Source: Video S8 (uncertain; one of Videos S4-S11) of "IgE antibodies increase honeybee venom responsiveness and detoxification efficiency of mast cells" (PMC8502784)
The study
The authors use cultured mouse and human mast cells, and mice, to ask how IgE antibodies affect mast cell responses to honeybee venom, and whether substances released by mast cells alter the venom's toxicity.

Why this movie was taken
It belongs to a set of venom toxicity tests on cultured mouse 3T3 fibroblasts. Venom was added either untreated or after mixing with fluid from activated mast cells; in some tests that fluid had first been treated with protamine (a heparin antagonist) or protease inhibitor. Which condition this file shows is unsure; if it is Video S8, it is probably untreated venom. Fluo-4 (green) is a calcium dye loaded into the fibroblasts; To-Pro-3 (turquoise) is a viability dye that marks the nuclei of dead cells. Single merged confocal view; recording began immediately after venom was added. The printed clock runs from 0 to 59 min over 163 frames, about 22 s apart on average. Scale bar 50 µm.

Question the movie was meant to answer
Do the fibroblasts stay alive or die under this treatment, and if any die, when and how many?

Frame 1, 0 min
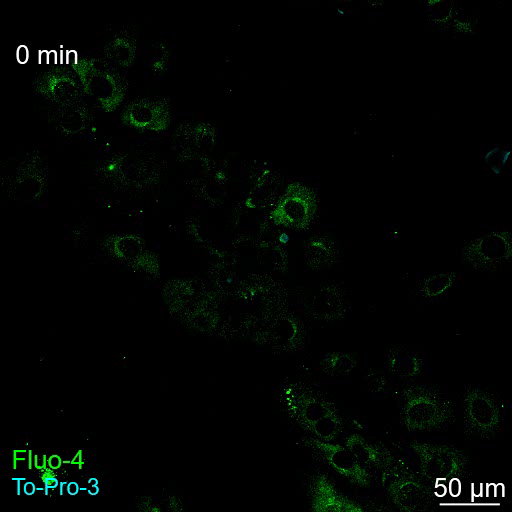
The 3T3 fibroblasts are alive and near resting calcium as venom reaches them. Fluo-4 is dim across their spread bodies, and no intact fibroblast has a nucleus stained by To-Pro-3. Healthy fibroblasts hold cytosolic calcium near 100 nM, some ten-thousand-fold below the medium, by pumping it out or into the endoplasmic reticulum behind a sealed plasma membrane. Fluo-4 brightens when that control fails, while To-Pro-3 reaches DNA only once the membrane is breached, so the two dyes can separate early injury from death.

In other work, melittin, the main venom peptide, inserts into lipid bilayers and permeabilises them, and venom phospholipase A2 helps break down the phospholipids. The experiment asks whether the fibroblasts withstand this attack; in the mast-cell conditions, heparin or proteases might blunt it, but the frame cannot show which condition this is.

Brighter rims around dark nuclei probably reflect dye held in endoplasmic reticulum, Golgi or mitochondria, as well as thicker cytoplasm there, rather than local calcium signals. A few cells are brighter, perhaps from uneven loading or a very early response. The few small To-Pro-3-positive bodies, one beside a bright fibroblast, are probably remnants of cells that died before the venom could act.

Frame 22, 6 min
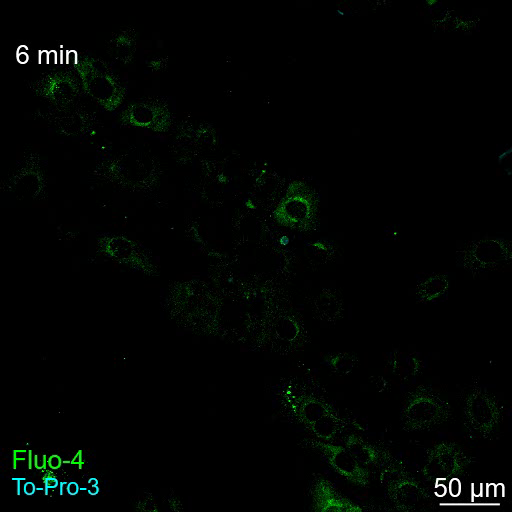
The fibroblasts are still holding their membrane barrier and calcium control six minutes into the exposure. No intact cell has gained a To-Pro-3-positive nucleus, none shows a sustained Fluo-4 rise, and the cells stay spread, without rounding or blebbing. Fluo-4 drifts slightly dimmer in many cells, the opposite of what calcium entry would cause; bleaching, dye export or a small focus change probably explains it.

The cells that were brighter at the start remain so without climbing, which favours uneven dye loading over an early venom response.

Melittin can open membranes within minutes at high dose, so this quiet period means the damage has not yet outrun calcium pumping and membrane repair. Venom may still be diffusing to the cells or building up on their membranes, the dose may be low, or, in a mast-cell condition, the venom may have been neutralised. Six minutes of survival cannot separate these, and brief calcium spikes could have been missed.

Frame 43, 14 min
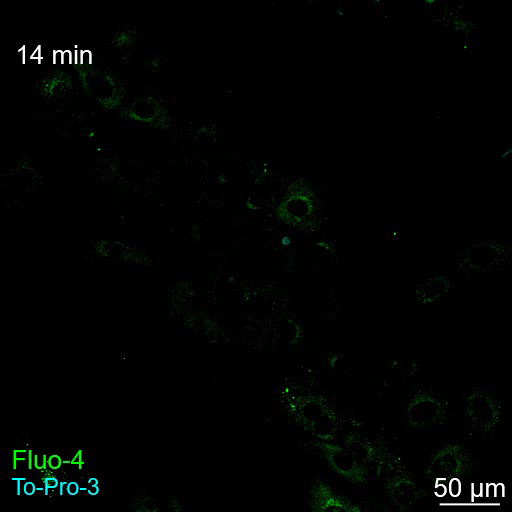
The fibroblasts are still alive and sealed at 14 minutes, with no sign that venom has broken their calcium control. No intact cell has gained a To-Pro-3-positive nucleus, Fluo-4 has not risen in any cell, and the cells keep their spread shapes and dark nuclei.

Fluo-4 instead keeps fading gradually in nearly all the cells, leaving mainly the perinuclear cytoplasm visible. Leakage through venom pores is an unlikely cause: calcium ions, far smaller than the dye, would enter first and brighten it, and pores wide enough to release Fluo-4 should also admit To-Pro-3. Bleaching or export by the cells' anion transporters fits better, though a slight focus drift could add to it.

The longer quiet period makes fast, high-dose lysis less likely. Low effective dose, slow venom delivery, membrane repair that keeps pace, or neutralised venom all remain possible, and an injury too mild for either dye to register cannot be excluded.

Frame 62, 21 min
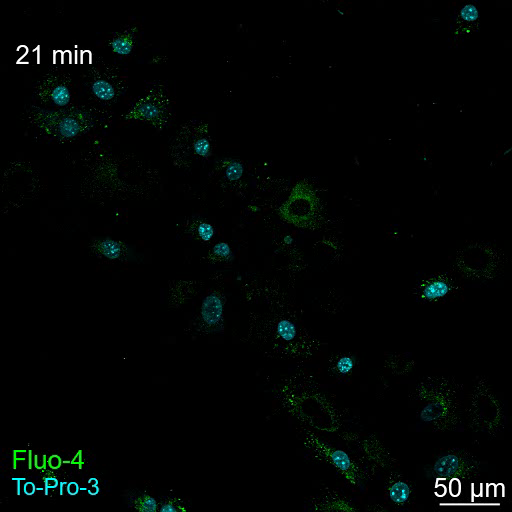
The fibroblasts are now dying in near synchrony: about 20 nuclei have taken up To-Pro-3, most between minutes 20 and 21, so their membranes have been breached. One cell brightened in Fluo-4 at 19 minutes and was To-Pro-3-positive by 20, consistent with calcium entry before larger leaks. The first cells to fail were far apart, which argues against death spreading between neighbours.

The stained nuclei remain whole, with bright chromocentres (AT-rich heterochromatin typical of mouse cells), which suggests lytic death rather than apoptotic fragmentation. Their Fluo-4 is now punctate, probably because cytosolic dye escaped while organelles kept some.

Several cells still exclude To-Pro-3; one central cell has brightened in Fluo-4, perhaps an early calcium rise. Membrane-bound melittin may have crossed a cooperative threshold, helped by phospholipase A2, although late venom arrival could also synchronise death. Complete neutralisation is now excluded, and the earlier quiet was a delay before rapid lysis, not evidence of mild injury.

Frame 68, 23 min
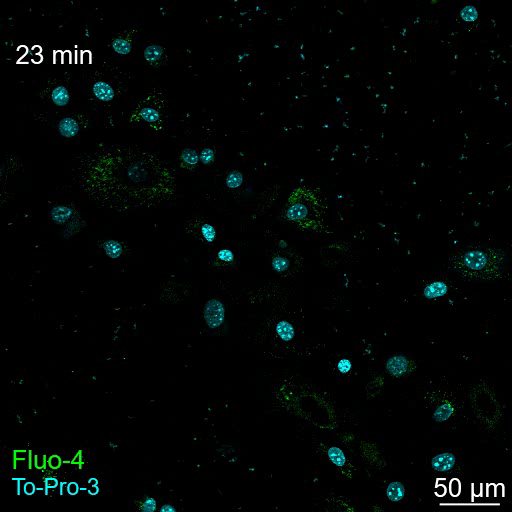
The fibroblasts keep losing membrane integrity, but the main wave is slowing: eight more nuclei take up To-Pro-3, bringing the total to about 29. The cell with raised Fluo-4 held that signal for over a minute before its nucleus stained, supporting calcium entry before larger leaks. A large, spread fibroblast shows the same order more slowly: its Fluo-4 began to climb, diffusely, at about 21 minutes, turned abruptly punctate at 23, and its nucleus began to stain about 20 seconds later. Probably calcium leaked in through small lesions for some two minutes, then cytosolic dye escaped through larger ones and left the dye held in mitochondria or endoplasmic reticulum.

Other cells stained with no clear Fluo-4 rise, so the calcium phase can be brief or hidden by low dye. Several already stained nuclei shift within their cells, probably as the cytoskeleton holding them collapses. A few dim cells near the lower margin still exclude To-Pro-3.

Small To-Pro-3-positive particles have been gathering in the cell-free areas since about 22 minutes, just after the first lysis. Nucleic acid from lysed cells, gathered into complexes by a cationic partner, fits this timing, but lysis alone is not enough: two companion recordings with dozens of dying fibroblasts show no such particles. Something in this medium probably condenses the released material; its identity is unresolved.

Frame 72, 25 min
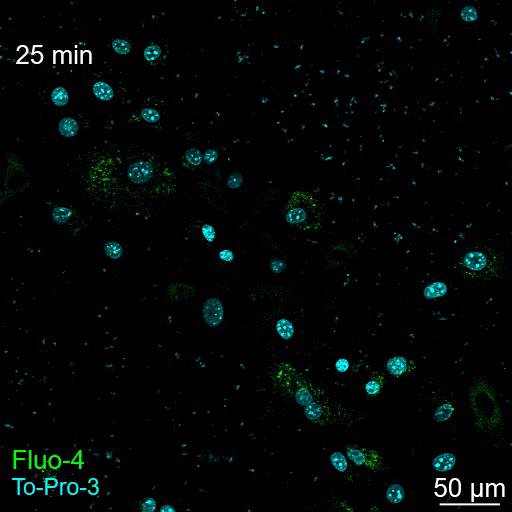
The late-failing fibroblasts are now losing their membrane barrier: four more nuclei take up To-Pro-3, bringing the total to about 33. Two lie in one elongated cell and begin staining together, so this is probably a binucleate fibroblast whose single plasma membrane was breached. Its punctate Fluo-4 brightens as staining begins, whereas a small neighbour's nucleus goes from faint to strongly stained within about 40 seconds. Such differences probably reflect how large the leak is and how much membrane each cell has.

Not every survivor is holding out intact. Fibroblasts near the right and left margins show a steady Fluo-4 rise while their nuclei stay dark, and a dim central cell brightens more weakly. Calcium control is probably failing there before To-Pro-3 can enter. Two of the dim lower cells noted earlier are among those now dead, so their survival was delay rather than resistance.

To-Pro-3-positive particles have roughly doubled in number since 23 minutes, far faster than the dead cells are increasing. Released nucleic acid that keeps condensing and settling would do this, though their origin remains unproven.

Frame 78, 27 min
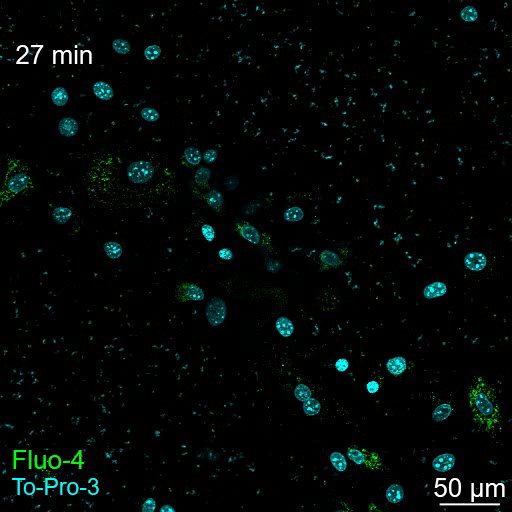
A second, smaller burst of lysis is removing the late-failing fibroblasts: about eight more nuclei take up To-Pro-3, bringing the total to about 41. Both margin cells and the weakly brightened central cell, which had raised Fluo-4 with dark nuclei, are now stained, supporting loss of calcium control as a step before larger leaks. In the right-margin cell, Fluo-4 turned from diffuse to punctate as its nucleus stained, as expected if cytosolic dye escapes and organelle-held dye stays.

That organelle signal is itself short-lived in some cells. It fades within about a minute in the binucleate fibroblast and another central cell, so organelle membranes are probably leaking too, though the large spread fibroblast keeps its puncta longer.

Most new deaths are among crowded central cells. Crowding may have limited the venom reaching each membrane, but neighbour effects are also possible. At least two faint central cells still exclude To-Pro-3; one now shows Fluo-4 puncta, perhaps early failure.

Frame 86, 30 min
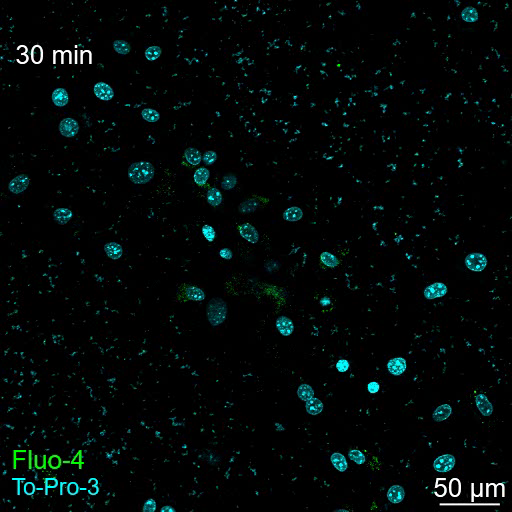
The last resisting fibroblasts are now failing. The central cell that had only Fluo-4 puncta begins to take up To-Pro-3 by 28 minutes, bringing the total to about 42, so its puncta did mark early failure. Its stain then gathers into a small, compact nucleus, perhaps condensed or only partly in the focal plane. A neighbouring elongated fibroblast starts a Fluo-4 rise at about 29 minutes and still has no clearly stained nucleus at 30, so it is probably losing calcium control before larger leaks open. Two dim nuclei in the central cluster brighten, but both were already clearly stained minutes earlier and had dimmed in between. They are therefore probably moving through the focal plane as the dead cells around them collapse, rather than only now admitting dye.

In the cells already dead, organelles are losing their calcium signal. Puncta in the large spread fibroblast and both margin cells fade almost completely over two to three minutes while the nuclei stay stained. Dye leaking from permeabilised organelles probably explains this, although calcium loss or bleaching could contribute. The large fibroblast's longer-lasting puncta were therefore only a delay.

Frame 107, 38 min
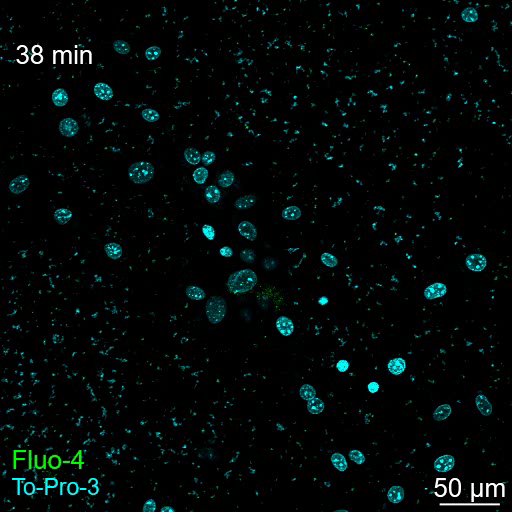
Killing is nearly complete, and the last visible failures are confined to the central cluster. The elongated fibroblast that raised Fluo-4 at 29 minutes has a strongly stained large nucleus by 31, so its calcium rise again preceded To-Pro-3 entry. A second nucleus just above it also stains by 31 minutes, bringing the total to about 44. Two very faint nuclei emerge nearby from about 33 minutes; they may be slowly leaking cells, or dead nuclei lying outside the focal plane. One sits beside the elongated cell's brightest puncta, so that Fluo-4 signal may have come from two overlapping cells rather than one.

The remaining organelle signal fades from cell to cell, lasting longest in those puncta, which are weak by 38 minutes. Dye loss from failing organelles still fits best. No cell now shows a fresh calcium rise, but with Fluo-4 so dim, an intact survivor could go unseen. Nuclei outside the cluster stay whole, without apoptotic fragmentation.

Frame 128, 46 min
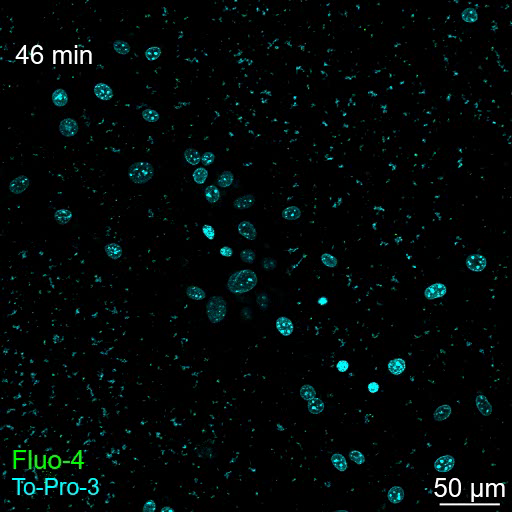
Venom killing has essentially run to completion, and the dead fibroblasts are losing their last visible calcium-dye signal. The remaining Fluo-4 puncta in the central cluster weaken through 41 minutes and are gone by 42, so organelles there have probably leaked their dye too. Around 43 minutes, the faint nucleus among those puncta becomes more distinct, with chromocentres showing by 46. This favours a second, overlapping cell as their source and suggests slow To-Pro-3 entry, although other faint nuclei nearby also sharpen slightly, so a focus shift may contribute.

No other fibroblast clearly gains a stained nucleus or a fresh calcium rise. About 46 To-Pro-3-positive nuclei are in view: the earlier 44 plus the two faint ones in the cluster. Even the compact ones lie where there was no stain before 20 minutes, so all of them were breached during the recording. The plateau probably means few susceptible cells remain, not that venom activity has ended. Nuclei stay whole, still favouring lysis over apoptosis, and the extracellular particles no longer visibly accumulate.

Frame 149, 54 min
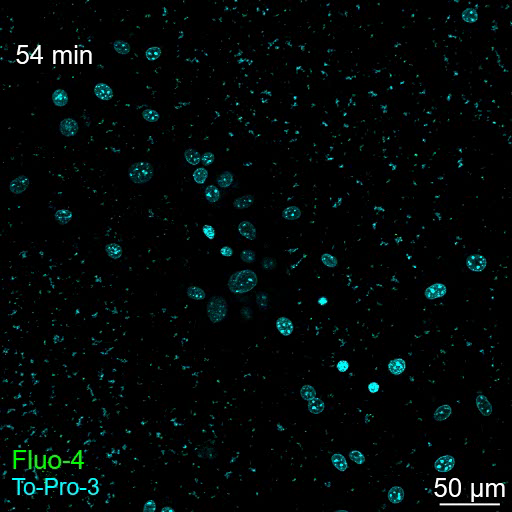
The fibroblasts have reached a stable end state, with no additional nucleus newly taking up To-Pro-3 and no Fluo-4 rise in any cell between 46 and 54 minutes. Nearly every fibroblast that can be identified is dead, most having lost their membrane barrier between about 20 and 31 minutes, although an intact cell without detectable Fluo-4 would still be invisible.

The dead nuclei keep their positions and chromocentres, so chromatin stays largely contained without fragmentation, still favouring lysis over apoptosis. The two faintest nuclei in the central cluster go on brightening slowly while most others dim slightly. Slow dye entry would do this, but so would nuclei settling toward the focal plane as the collapsed cells flatten. The second is plausible because neighbours in this cluster dimmed and returned earlier.

The To-Pro-3-positive particles also hold their places, so they are probably stuck to the dish. They remain sparse around the central nuclei, perhaps because collapsed cell remnants still cover the surface there. Their composition remains unresolved.

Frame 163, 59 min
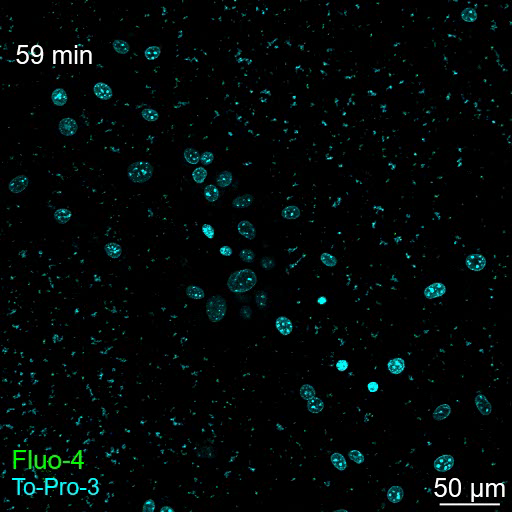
The dead fibroblasts do not change visibly in the last five minutes: no further nucleus takes up To-Pro-3, and no cell regains or raises Fluo-4. Chromatin stays contained, with its chromocentres in place and no fragmentation, so nearly 40 minutes after the main wave, the dead nuclei still look lysed rather than apoptotic.

The movie therefore answers its question: the fibroblasts held their membranes for about 20 minutes, then nearly all those identifiable died by about 31, leaving roughly 46 stained nuclei, none of them stained before the venom took effect. In several cells a Fluo-4 rise came first, which fits calcium entry through small lesions before To-Pro-3-sized leaks.

Such thorough killing alone would suit untreated venom or failed mast cell protection. The companion recordings favour the second: this movie's file number fits the mouse mast cell series, in which a neighbouring recording keeps almost all its fibroblasts alive for an hour. The protective component was therefore probably blocked here, and protamine is the likelier blocker, because it could also condense released nucleic acid into the particles. That is an inference; nothing in the movie labels the treatment, or shows whether melittin, phospholipase A2 or both caused the lysis.

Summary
3T3 fibroblasts keep cytosolic calcium low behind a sealed plasma membrane. In other work, melittin permeabilises such membranes and kills cells by lysis [PMC5596576], helped by phospholipase A2. Here the barrier held for about 20 minutes: nuclei excluded To-Pro-3, and Fluo-4 only dimmed. Fibroblasts that survived in a companion movie dimmed just as much, so bleaching or dye export explains this better than venom. Failure was then abrupt. About 20 nuclei stained by 21 minutes, most within the preceding minute, and about 41 were stained by 27 minutes, with the last clear failures near 31. In several cells, a Fluo-4 rise came before nuclear staining, by about two minutes in one large cell, which fits calcium entering through small lesions before larger leaks opened. Fluo-4 then became punctate as cytosolic dye was probably lost, and the puncta faded by 42 minutes, probably as organelles leaked too. From 46 to 59 minutes little changed, beyond two faint nuclei brightening slowly. Most dead nuclei stayed whole with visible chromocentres, and none fragmented, favouring lysis over classical apoptosis.

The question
The fibroblasts die, and the movie shows this clearly. No intact cell is stained at 0 minutes; about 20 nuclei are stained at 21 minutes, 41 at 27, 44 at 38 and 46 at 59. Nearly every identifiable cell is killed, mostly between 20 and 31 minutes. None of the final nuclei, compact ones included, was stained before the wave. A survivor without detectable Fluo-4 could be missed. The treatment is not labelled. The file order across the paper's movies places this one as Video S6 rather than S8, in the mouse mast cell series. The movie before it shows almost no death in an hour and the one after shows gradual death. This is therefore probably venom mixed with mast cell fluid whose protection was blocked, most likely by protamine; untreated venom is not excluded.

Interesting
1. Death is delayed, then nearly synchronous, with crowded central cells failing later. A companion movie, probably untreated venom, also shows a delay (about 28 minutes) and an abrupt wave. Membrane-bound peptide may need to reach a threshold, with crowding lowering the dose per cell. The timing is certain, the cause a guess; late mixing could also explain it. Test with fluorescent melittin, a tracer for venom arrival, and varied dose and cell density.

2. To-Pro-3-positive particles appear from 22 minutes, just after the first lysis, multiply until about 35 and persist. Two companion movies with dozens of dead fibroblasts have none, so lysis and venom alone probably do not make them. Protamine complexed with released nucleic acid is a good candidate: in other work protamine aggregates DNA [PMC12490016] and forms particles with RNA [PMC7470126]. The timing and the contrast are well supported, the composition a guess. Test with DNase, RNase, heparinase, and protamine alone on lysed cells.

3. A few nuclei become small and intensely stained. Two at the lower right lose about 40% of their area, mostly soon after To-Pro-3 enters; one shows clear chromocentres at 21 minutes and is compact by 25. Compaction after the breach, not before it, suggests chromatin collapsing in an already lysed cell rather than apoptosis. Confidence is moderate, since focus and display saturation matter. Test with z-stacks, a histone reporter and caspase inhibition.

